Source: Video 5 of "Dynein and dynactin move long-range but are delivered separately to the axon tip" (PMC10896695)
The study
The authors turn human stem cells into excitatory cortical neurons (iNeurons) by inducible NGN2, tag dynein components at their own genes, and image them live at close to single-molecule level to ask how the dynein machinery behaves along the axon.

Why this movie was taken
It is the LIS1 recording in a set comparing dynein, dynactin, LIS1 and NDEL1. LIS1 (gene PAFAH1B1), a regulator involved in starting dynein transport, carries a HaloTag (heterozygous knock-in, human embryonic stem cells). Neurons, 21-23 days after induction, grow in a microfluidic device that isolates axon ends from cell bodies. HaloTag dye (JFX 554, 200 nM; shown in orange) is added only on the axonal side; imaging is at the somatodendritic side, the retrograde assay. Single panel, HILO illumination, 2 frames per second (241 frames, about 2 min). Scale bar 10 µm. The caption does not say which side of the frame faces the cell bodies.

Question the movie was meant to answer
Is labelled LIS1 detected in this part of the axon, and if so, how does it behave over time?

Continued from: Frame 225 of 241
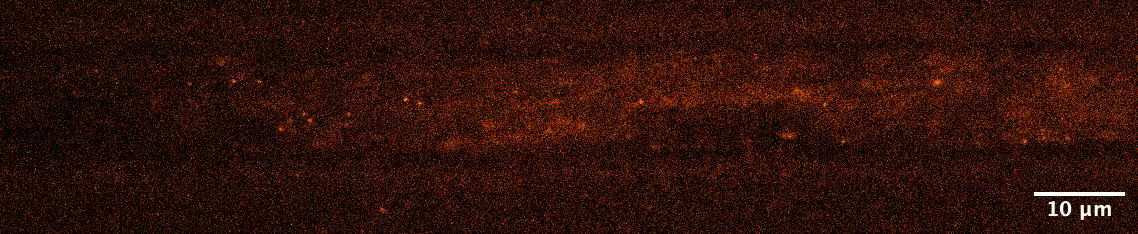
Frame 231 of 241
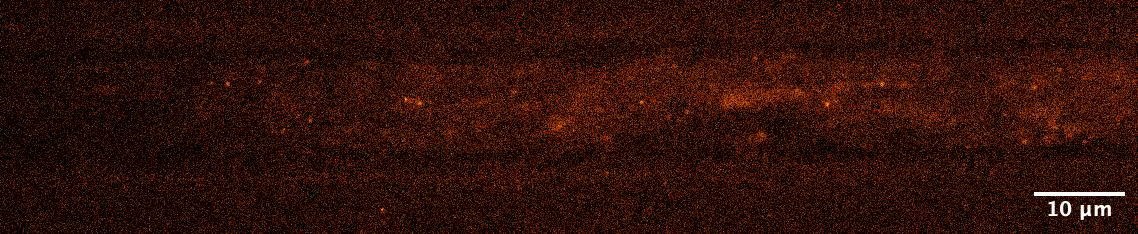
Dynein very probably carries the bright distal arrival on toward the presumed soma, in one of the clearest runs of the movie. This LIS1 punctum advances in every frame, about 6 µm in 3 s, at a nearly constant 2 µm/s, as expected of a complex meeting little resistance. It ends smaller and dimmer, with a weak spot about 2 µm behind. LIS1 copies may have been lost or left behind, but defocus, bleaching or a separate cargo fit equally well. In the somaward half, the punctum that had restarted covers about 1 µm more and stops again, still bright, so its movement comes in short bouts.

Held LIS1 stays put nearby: a spot ahead of the bright mover brightens in place, and the mid-bundle pair and off-bundle spot do not shift, so drift is excluded. The somaward cluster thins from about four spots to two without traceable departures, so release and bleaching both remain possible. No anterograde run can be followed in these 3 s.

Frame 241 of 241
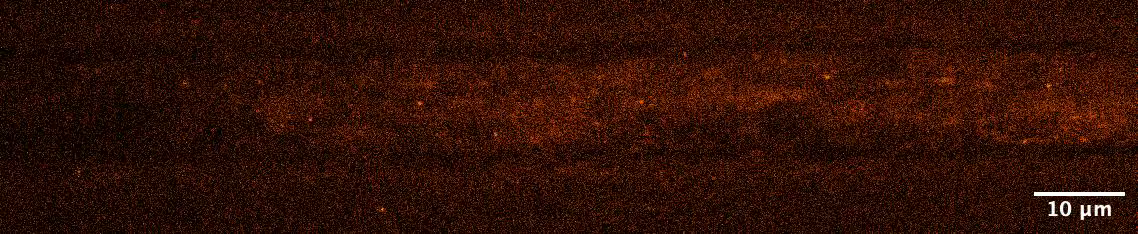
Dynein carries the same bright LIS1 punctum on toward the presumed soma, another 6 µm or so in 5 s. The pace is uneven: about 0.6 µm/s for 1.5 s, near 2 µm/s for the next second, then about 1.3 µm/s. The punctum brightens by nearly half and lengthens near frame 237, so its earlier dimming was more likely focus or orientation than lost LIS1, although a second cargo overlapping it briefly would look the same. With the last interval, LIS1 has stayed with this complex for about 12 µm.

Near the distal margin, another spot creeps the opposite way by about 1.6 µm, while an edge spot close by stays fixed. This is slower than typical kinesin runs and slips back slightly at the end, so opposed motors or local axon movement are possible.

One of the mid-bundle pair vanishes as its partner stays; the held spot ahead of the mover fades before being reached.

Overall, LIS1 is detected here riding long retrograde runs, making fewer fast runs the other way, and held in place. The runs support long-distance co-transport, but cannot exclude exchange of LIS1 copies.

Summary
In axons, dynein carries cargo from the distal tip toward the cell body, and LIS1 helps assemble active dynein complexes. Here, LIS1 labelled at the axon ends appears as sparse puncta over haze that may include soluble LIS1. From the first seconds, many puncta run one way, presumably toward the soma, mostly at 0.6-2 µm/s, while neighbours stay fixed. They pause, restart and pass one another independently, as expected if each cargo has its own motors and obstacles. Along one edge axon, one or two puncta can be followed from the start until about 77 s over some 75 µm, when one parks and stays, although they overlap on the way. Further runs follow on that edge, including about 38 µm at 69-106 s and a fast one of 27 µm at 76-84 s (3.2 µm/s). Two puncta instead run away from the presumed soma at 3-4 µm/s, at about 25-34 s and 46-52 s. Held LIS1 persists throughout, with some spots lost, added or set moving.

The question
Yes: labelled LIS1 is detected from frame 1 and behaves in three ways. Most moving puncta make sustained retrograde runs past fixed spots (for example frames 1-155 and 138-213 on the edge, and 222-241), so drift and free diffusion cannot explain them. Speeds and distal-only labelling support dynein-driven transport, with LIS1 staying aboard for about 25-35 µm on single tracks (frames 55-120 to the side of the edge axon, and the fast run at 152-169). This contrasts with reconstituted dynein-dynactin-JIP3, where only about 22% of moving complexes carry LIS1 and these are slower [PMC7615804]. A few puncta run the other way over more than 20 µm. Other LIS1 stays in place for tens of seconds (frames 74, 173 and 241). The movie cannot show LIS1 copy number, rule out exchange of copies, or confirm dynein's presence. Direction is inferred, and dye leakage is not excluded.

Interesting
1. Arrest is reversible. A cargo that ran about 32 µm stops near frame 120, sits for over 45 s with LIS1 visible, then runs about 5 µm more (frames 215-227); others wait 2-10 s (frames 58-96), and a patch held from the start sends out a runner at frame 59. I am fairly confident of the pauses and restarts; that LIS1 helps restart the motor is a guess. Two-colour imaging with dynein, and acute LIS1 depletion, could test it.

2. Two LIS1 puncta travel distally faster than the roughly 1 µm/s of dynein carried by kinesin-1 in other axons [PMC4893161], and one of them stops and is held (frames 50-69 and 92-106). I am confident of the movement, less so of its origin: LIS1 may turn round after leaving the tips, ride a faster kinesin on a vesicle, or have been labelled by leaked dye. In the study's recording with dye on the soma side, LIS1 runs mostly go this way, some as fast. Two-colour imaging with kinesins and a dye-leak control would help.

3. LIS1 occupies the same mid-bundle and distal-half sites at 36, 86 and 120 s. These may be anchored complexes or docked organelles. The immobility is certain, its axonal origin less so, because an off-bundle spot is equally fixed. Microtubule and organelle markers, plus an untagged, dye-treated control, would test this.

